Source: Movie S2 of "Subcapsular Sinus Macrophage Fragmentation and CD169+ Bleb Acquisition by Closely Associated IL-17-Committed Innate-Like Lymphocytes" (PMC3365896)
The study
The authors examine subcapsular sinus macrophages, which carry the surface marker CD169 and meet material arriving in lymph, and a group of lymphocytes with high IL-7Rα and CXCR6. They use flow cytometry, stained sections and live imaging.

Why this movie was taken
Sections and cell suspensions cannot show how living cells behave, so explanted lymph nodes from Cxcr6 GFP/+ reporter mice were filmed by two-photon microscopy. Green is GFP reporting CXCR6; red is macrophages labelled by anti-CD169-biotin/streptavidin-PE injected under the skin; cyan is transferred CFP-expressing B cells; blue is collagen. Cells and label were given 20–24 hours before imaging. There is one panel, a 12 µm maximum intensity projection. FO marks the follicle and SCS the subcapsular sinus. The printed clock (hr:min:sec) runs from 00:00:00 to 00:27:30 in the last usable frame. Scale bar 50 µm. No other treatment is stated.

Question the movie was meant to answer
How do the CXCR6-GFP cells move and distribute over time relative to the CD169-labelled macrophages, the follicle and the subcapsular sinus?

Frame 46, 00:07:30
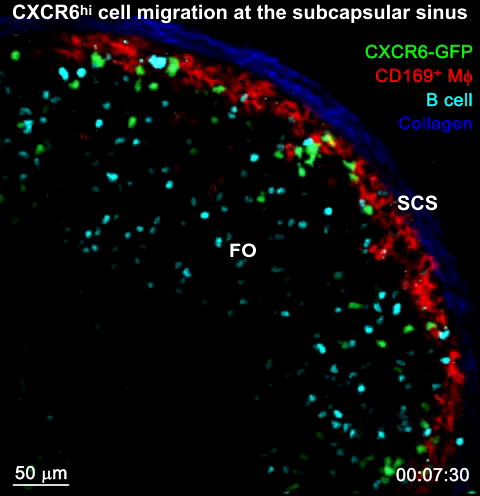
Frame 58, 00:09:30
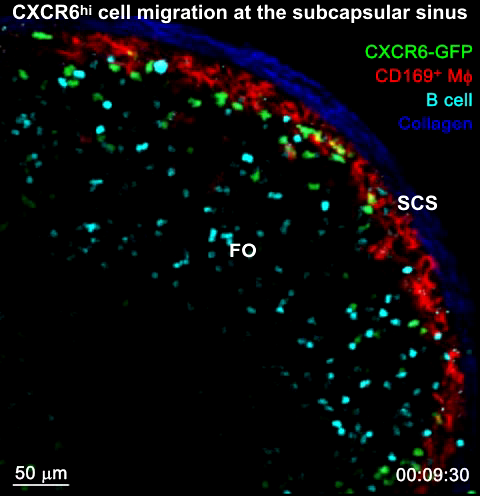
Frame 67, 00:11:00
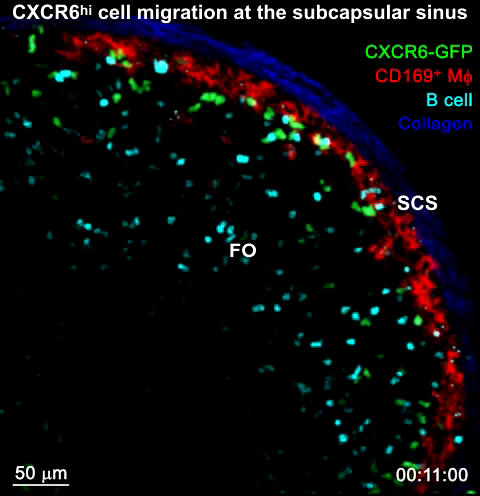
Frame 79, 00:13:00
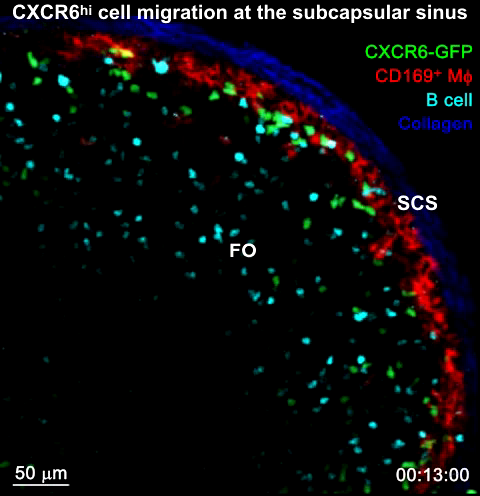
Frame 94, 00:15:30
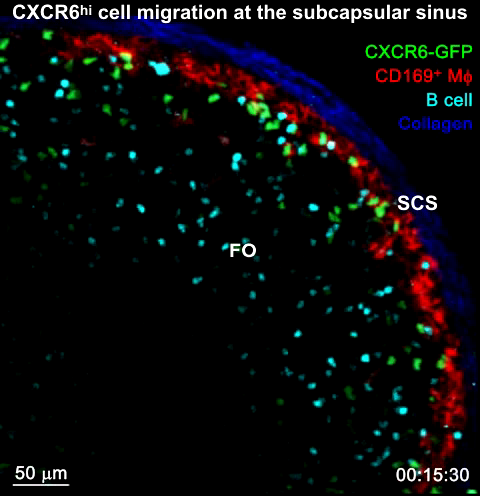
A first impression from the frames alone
Short-lived gatherings of growing size come before the lasting one. Seen: a branched mass about 20 µm deep at 07:30 breaks up within about a minute or two. A mass of 25–35 µm packs at 13:00, about 45 µm away, and loosens after about 14:30. The third, from 20:00, reaches about 60 by 45 µm with its arms and persists, near or between the earlier sites. Inference: clustering may need a threshold number of cells or amount of signal, with early clusters failing and a larger one sustaining itself. Three events cannot establish a trend, and rising local density alone could give larger, longer clusters.

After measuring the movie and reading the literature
Small gatherings before a lymphocyte swarm look ordinary
Lymphocytes at the edge of a mouse lymph node bunched up briefly before one large lasting swarm, but bunches of similar size form in a sister movie without a swarm, and in this movie clear inward crawling was seen only as the one large swarm formed.

There is one swarm here, so no trend or threshold can be shown; the crawling-cell lifetime simulation that the idea calls for did not match real cell persistence and cannot be used.

The gatherings are real. CXCR6-GFP lymphocytes packed into a 353 µm² object at 7 min that was gone by 8.5 min, then one that reached 509 µm² at 14.5 min and loosened, then a swarm that jumped to 1367 µm² at 20 min and stayed above 1300 to the end. But a 307 µm² group at 2 min also lasted 2 min, so early lives run 2.0, 1.5 and 2.0 min, and the second gathering thinned to a chain without emptying.

S1 is the available comparison, with no swarm. It has 5 groups of 353 µm² or more among 24 tracks, at about the same rate as early S2 (8.0 against 8.9 tracks per 10 min). In fixed discs its peak is 529 µm² against 474 in early S2 and about 1000 in the swarm. Its groups are partly chains, and one touches the scale-bar label. The second gathering beats density-matched chance (p 0.00-0.02), but so do S1 sinus groups at 11 and 22 min. Some contact or shared path is likely; none was tested.

The swarm differs. Linked cells 15-110 µm away moved inward at 5.3 ± 0.9 µm/min at 18-20.5 min, above all 63 earlier border windows in S2 though 1 of 462 S1 windows matched it. Before the first two gatherings it was 0.4 and 0.1, on only 25 and 33 links. Near site 2 there was a local inward drift of 4.4 ± 1.9, matched by 3.6% of earlier windows. GFP area had begun to rise by 16.5 min, including far from the site, and doubled by about 22 min. Density alone does not make the swarm: random placement gives 869 µm² at the 95th percentile against 2294. CD169 fell slowly with no local step, so a macrophage trigger is undecided.

The second gathering lies 15 µm from the final centre, but 5 of 12 earlier border gatherings lie within 30 µm. The source paper reports the swarm in 4 of 10 movies with its stimulus unknown; transient and persistent clusters and a clustering threshold are in print for neutrophils. What is left is a modest description in lymphocytes, cause untested.

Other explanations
1. Critical size with self-amplification (first reader): about 13%. For: size and life correlate below swarm size (0.64, S2). Against: the correlation is as strong in S1 (0.84), where nothing takes off; 5 of 5 S1 groups of 353 µm² or more and 2 of 2 in early S2 did not ignite at once; no wider recruitment to gatherings 1 or 2. A threshold above 510 µm² is not excluded.
2. Gathering 2 seeded or marked the swarm site: about 12%, overlapping rival 1. For: 15 µm away, never fully emptied, near-field drift. Against: largest object back to 157-206 µm² at 17.0-18.0 min, inward velocity 0.5 ± 1.2 near and -0.1 ± 1.0 far at 15-17 min. Closeness is not striking: 5 of 12 earlier border gatherings lay within 30 µm of the final centre and 3 within 19 µm, though one of these began at 18 min as the swarm was starting.
3. Rising density alone: under 3% for the swarm. Random placement of the late cell area gives at most 869-993 µm² (95th-99th percentile) against 2294.
4. Artefact: under 5% for the swarm; drift is gradual, at most about 8 px, with no jump in collagen or CD169 at 19-20 min. Overlap within the 12 µm projection could inflate the small groups.
5. Macrophage loss as trigger: cannot tell. CD169 falls from about 102 to 65 in the swarm sector, also in most neighbours, with no step before the swarm.

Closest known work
Nearest: PMC3365896 (opened, the source) reports the swarm in this movie. Left as new: measured small gatherings before it, and that similar ones occur in S1.
PMC8298094 (opened at passages): zebrafish neutrophils at wounds; 14% of larvae had transient clusters that formed and dissolved, 50% persistent swarms; scouting, amplification and stabilisation phases and a pioneer cell. Differs in cell type, species and hours-long scale.
PMC6881817 (opened at passages): neutrophil swarms with macrophages in the mouse subcapsular sinus after vaccination, likened to smaller transient swarms in earlier infection work (Chtanova 2008). Same place, other cell type.
PMC7372224 (opened at passages): neutrophil clusters; its introduction cites a critical threshold of initial clustering that correlates with swarming, the reader's idea already in print for neutrophils.
PMC5017864 (opened at passages): same CXCR6-GFP cells, shuttling across the sinus floor and clustering after injected CCL20; no hit for 'swarm'.
PMC2569002 (Chtanova 2008): not in the open collection, so not read.

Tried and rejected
A random-walk lifetime model under-reproduced the observed persistence of occupancy (0.48 against 0.56 at 30 s at its best step), so the reader's proposed lifetime test against non-interacting crawlers failed as a test and is not used. Static placement nulls were used for size only; they also flag 2 of 5 S1 sinus windows at p 0.03 or less, so beating them does not mark a pre-swarm state. CD169 loss as trigger: no local step. Density alone as cause of the swarm: rejected. Drift, repeated frames and the misordered last frame do not change the result. An earlier draft relied on S1's 8-minute group; it touches the scale-bar label and is now given little weight.

